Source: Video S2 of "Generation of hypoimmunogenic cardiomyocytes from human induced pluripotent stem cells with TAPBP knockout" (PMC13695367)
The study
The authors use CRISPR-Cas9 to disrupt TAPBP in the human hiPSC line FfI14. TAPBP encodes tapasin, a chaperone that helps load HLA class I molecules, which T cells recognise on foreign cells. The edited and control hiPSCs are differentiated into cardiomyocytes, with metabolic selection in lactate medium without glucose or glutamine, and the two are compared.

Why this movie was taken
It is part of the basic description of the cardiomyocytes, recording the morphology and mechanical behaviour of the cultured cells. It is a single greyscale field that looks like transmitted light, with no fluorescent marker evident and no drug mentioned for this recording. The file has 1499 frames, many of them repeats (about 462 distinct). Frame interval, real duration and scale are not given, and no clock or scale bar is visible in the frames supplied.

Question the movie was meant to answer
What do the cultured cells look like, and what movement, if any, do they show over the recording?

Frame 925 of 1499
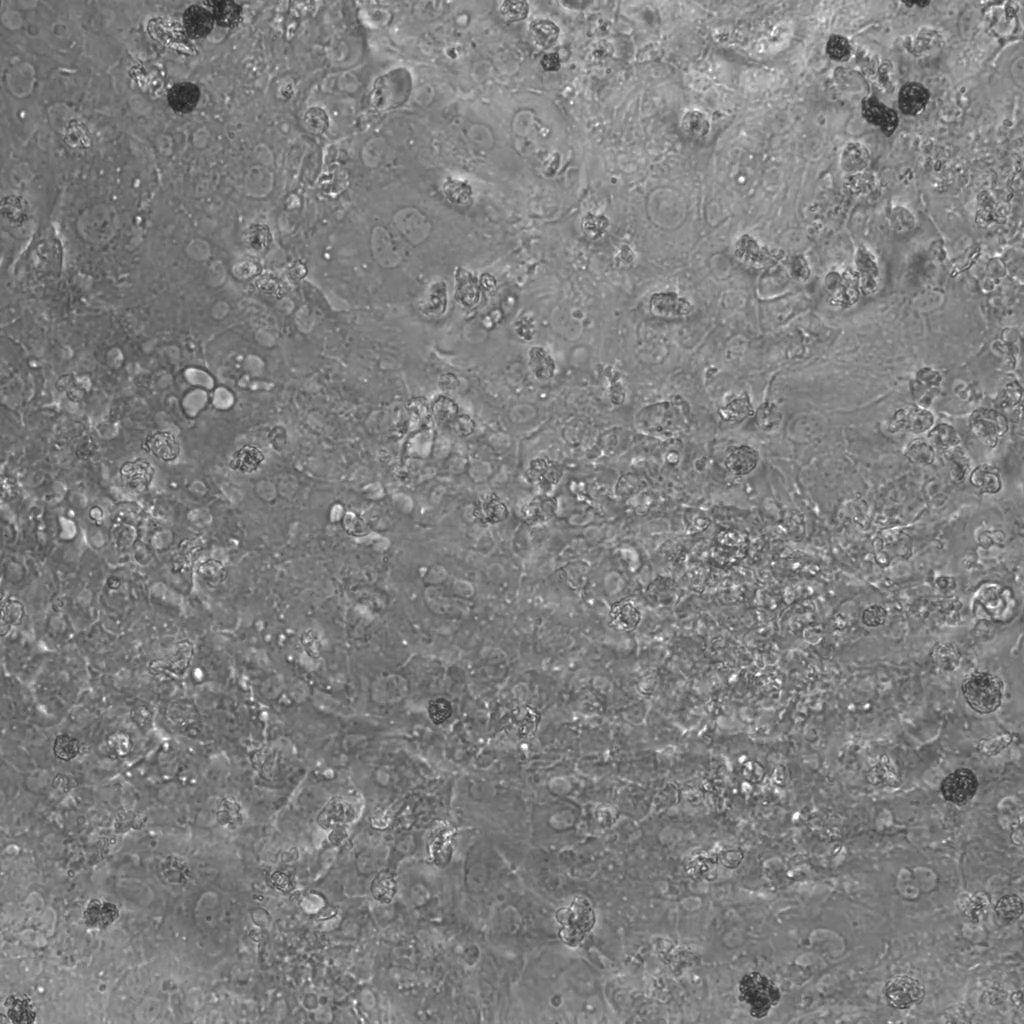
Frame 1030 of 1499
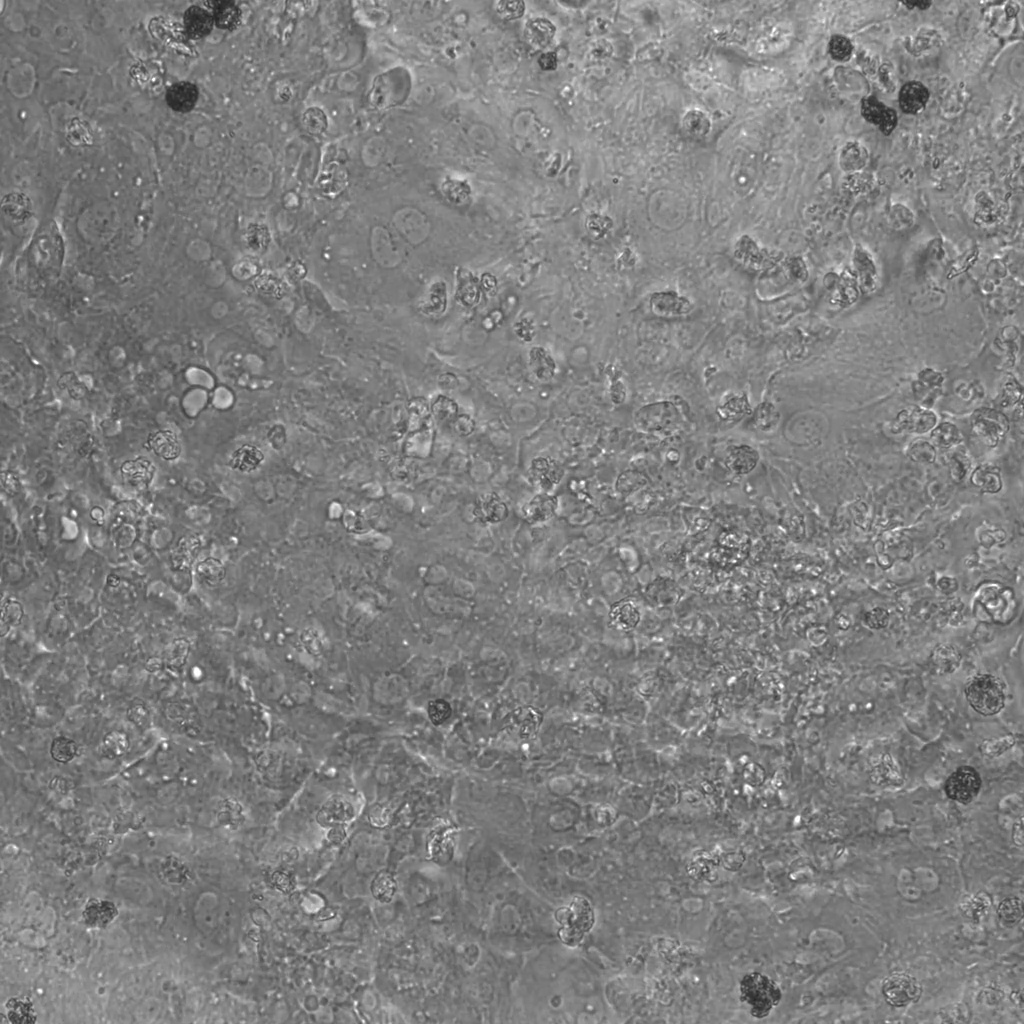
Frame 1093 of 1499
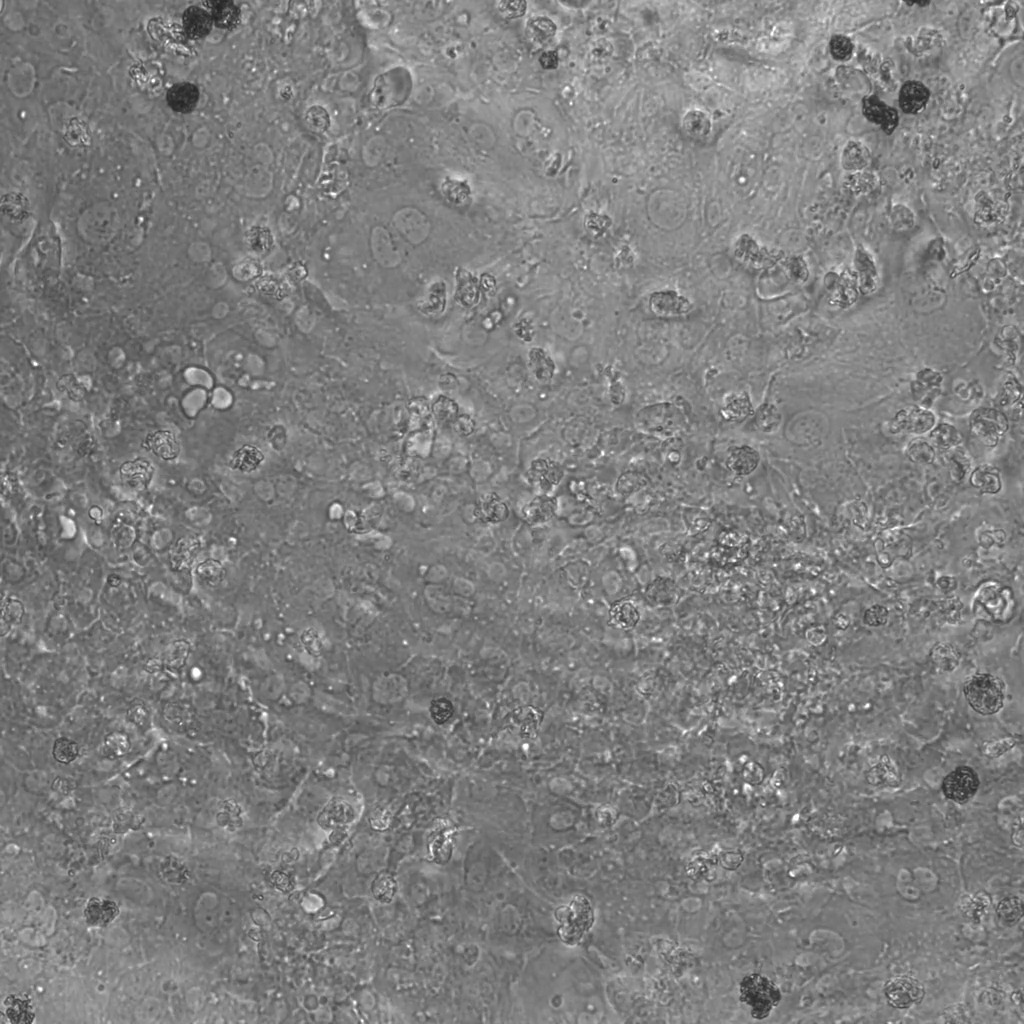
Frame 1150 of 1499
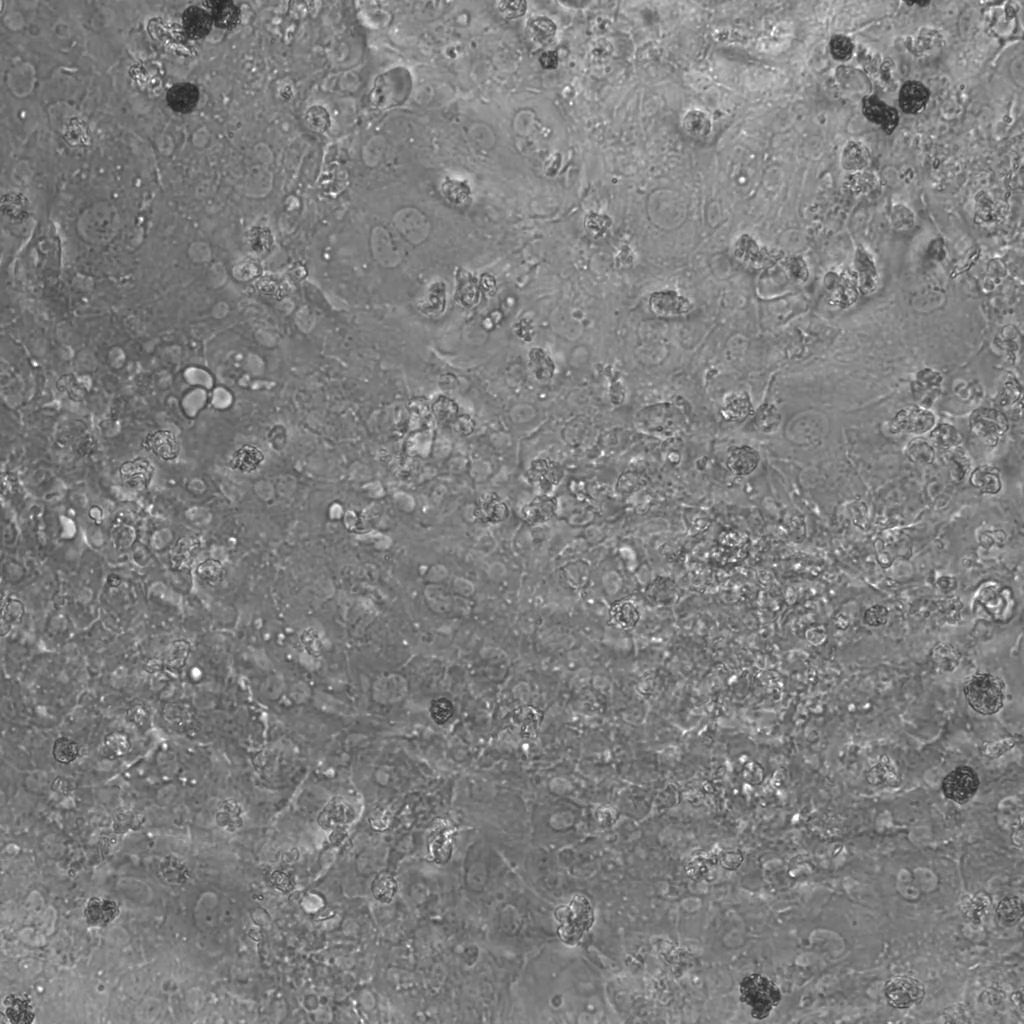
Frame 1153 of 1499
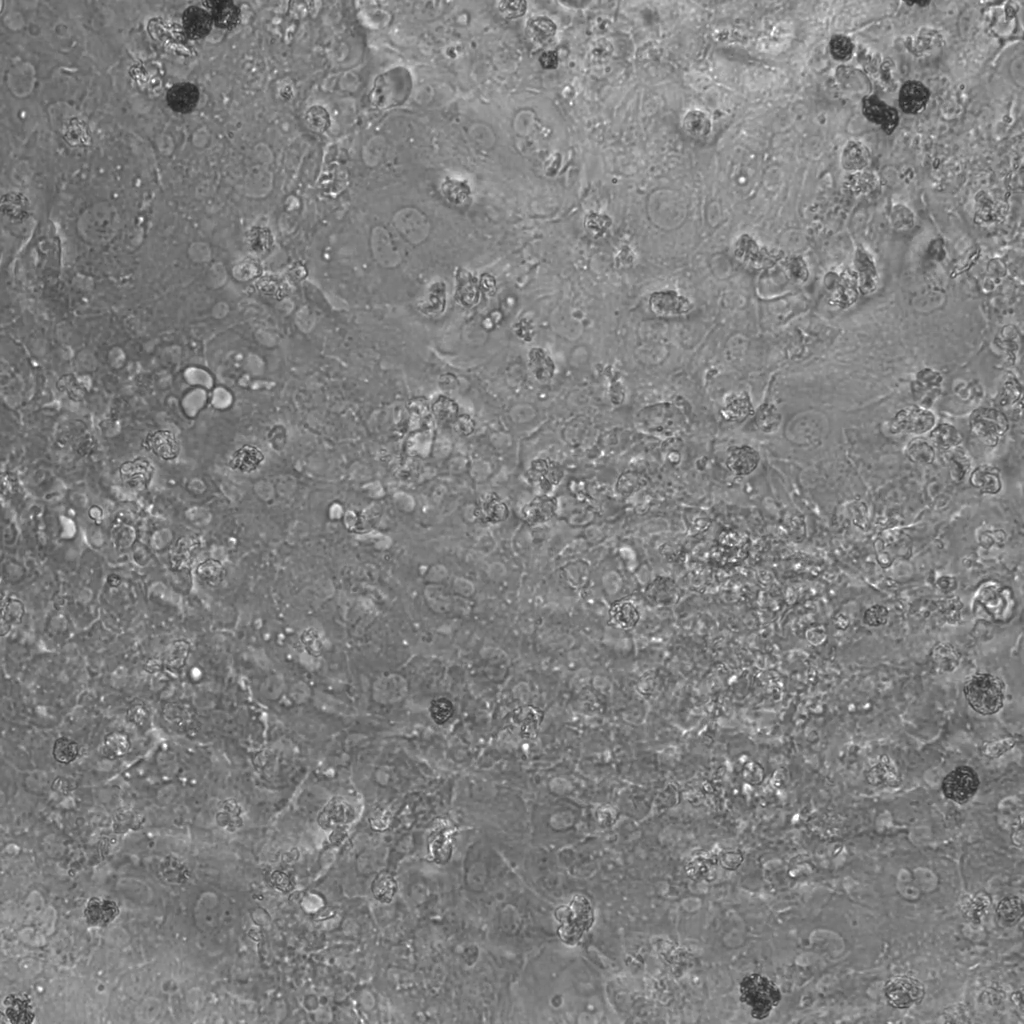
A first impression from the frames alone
Nearly synchronous start but uneven end: some cells are stretched past resting length while others still shorten. Seen: shortening begins within a few frames across the field, yet at frames 1030 and 1339 the right part is longer than at rest while the upper left is still shortened, and it later recoils. Earlier beats show the same late outward swing of the large right-hand body. Known: unequal active duration in mechanically coupled muscle lets early relaxers be stretched by late ones. Inference: the repeat points to a stable regional difference in action potential length, calcium removal, load or cell type. Uneven attachment in a uniformly activated sheet is a purely mechanical alternative. Stretching still-active cells could also feed back on their calcium and cross-bridges, which is untested here.

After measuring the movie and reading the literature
Heart cells relax unevenly, stretching other regions
In two recorded sheets of beating lab-grown human heart cells, one edited and one control, all regions start moving almost together, but about a fifth to two fifths of the image blocks shorten first and are later pulled longer than at rest while other blocks are still shortened, in the same places on every beat.

Cause first: nothing in this recording tests voltage, calcium or force, and the simplest cause failed a quantitative check. Coupled chains with unequal force duration, given the release spread measured in the movie, produce at most about 5% reversing segments, against 13% seen horizontally.

The event itself is solid. Motion starts across the field within the sampling limit; peak release speed spreads over about 14 frames, or 90 ms at the clock implied by Fig. S3B. In the right-hand region 14 of 16 blocks are stretched more than 0.3% beyond rest 120 frames into the beat, in 4 of 4 complete beats, while 22 of 25 upper-left blocks are still shortened by more than 0.3%. The regional averages do the same in the partly recorded first beat, a second analysis agrees at frames 1030 and 1339, and the dark right-hand body swings past rest and back each time. Resting noise is near 0.01%, the field-average strain stays near zero and sharpness hardly changes, so drift and refocusing are not responsible.

Over the whole main field, 73 of 400 blocks shorten and later stretch past rest on every complete beat; in the control field 154 of 400 do. With one field each, genotypes cannot be compared, but the knockout is not required.

The reader's timing needs correcting. Reversing blocks lose half their shortening by a median of 38 frames and cross rest length at 86, before general release. The exchange begins in the plateau and ends in a sharp stretch at release. Many late-stretched blocks never shortened at all, and reversers do not lie closer to late-deepening blocks than chance. So patches with different force time courses, some yielding under load, fit better than patches that merely switch off at different times. Chains with one common time course never reversed with any mix of stiffness, viscosity or anchoring tried, though these models are one-dimensional and unfitted.

The proposed electrical or calcium difference is the weaker branch. In similar monolayers on rigid plastic, complex regional motion coexisted with uniform action potentials and went away on detachment or a soft gel (PMC9299844). These cells were on a coated plate. The source paper shows a double-notched relaxation peak in Fig. S3B without comment.

PMC9299844 covers most of this ground, and PMC7511828 suggested passive stretch of an early relaxing region. What remains new is a signed, beat-stable map of tissue patches beyond resting length while others deepen. Simultaneous calcium and strain imaging on rigid and soft surfaces would decide the cause.

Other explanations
1. Uniform force time course with uneven attachment, stiffness or viscosity. For: fibronectin-coated plate; complex motion goes away on detachment or hydrogel in PMC9299844. Against: 0.000 reversers in all such toy chains; real two-dimensional sheets may behave differently. About 20%.

2. Yielding under load: length-tension instability, as modelled in PMC9299844. For: reversers give way during the plateau, 38 frames after onset, which fits this better than unequal release times. Against: my crude amplitude-only version gave 0.000 reversers, but it lacks their sarcomere kinetics. Included within the explanation kept; about 40% as the source.

3. Regional action potential or calcium duration (first reader). For: stable map. Against: measured release spread is too small in the toys; exchange starts mid-plateau; uniform action potentials under complex motion in PMC9299844. About 25%.

4. Different rise times with equal durations. For: 0.2-0.7% reversers. Against: too few, but larger or slower differences were not tried. About 5-10%.

5. Direct pulling by an adjacent late patch. Against: only 36 of 52 horizontal and 13 of 23 vertical reversers have a late-deepening block within 2 blocks, no more than the background of 82% of all blocks. So coupling may be longer-range; which patch pulls which is untested.

6. Focus, drift, compression: under 2%.

7. TAPBP knockout effect: present in the control too, under 3% as the sole cause.

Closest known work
PMC9299844 (opened), nearest. hiPSC-cardiomyocyte monolayers on glass or plastic: multiphasic, regionally varied, beat-stable motion with uniform action potentials, lost on detachment or hydrogel; their model has weaker cells stretched and shortened cells yielding during the plateau. Left as new: signed strain showing patches beyond resting length at the end of the beat while others still deepen.

PMC7511828 (opened). Synchronous contraction, regional start of relaxation, suggested passive stretch of the early region. Different: stretch inferred, no strain past rest.

PMC13574337 (opened). Single sarcomeres overextend, often at the end of contraction; largely stochastic. Different: sarcomere scale, whereas here the map repeats.

PMC12141862, PMC6895104 (opened). Strain maps with heterogeneity; no late overshoot in the passages read.

PMC10911597, PMC9510985 (abstracts only). Stretch or lengthening during relaxation speeds relaxation or affects crossbridge detachment.

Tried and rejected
Rigid motion, focus and keyframe artefacts. Knockout specificity. A right-versus-left divide: horizontal reversers are 34 in the right half and 18 in the left. Unequal release time alone: fails on amount when tied to the measured release spread. Adjacent-neighbour pulling: no enrichment over background. Static stretch at lower left lasts the whole beat and is probably a weak or passive patch. One simulation returned no output and was replaced by a check.

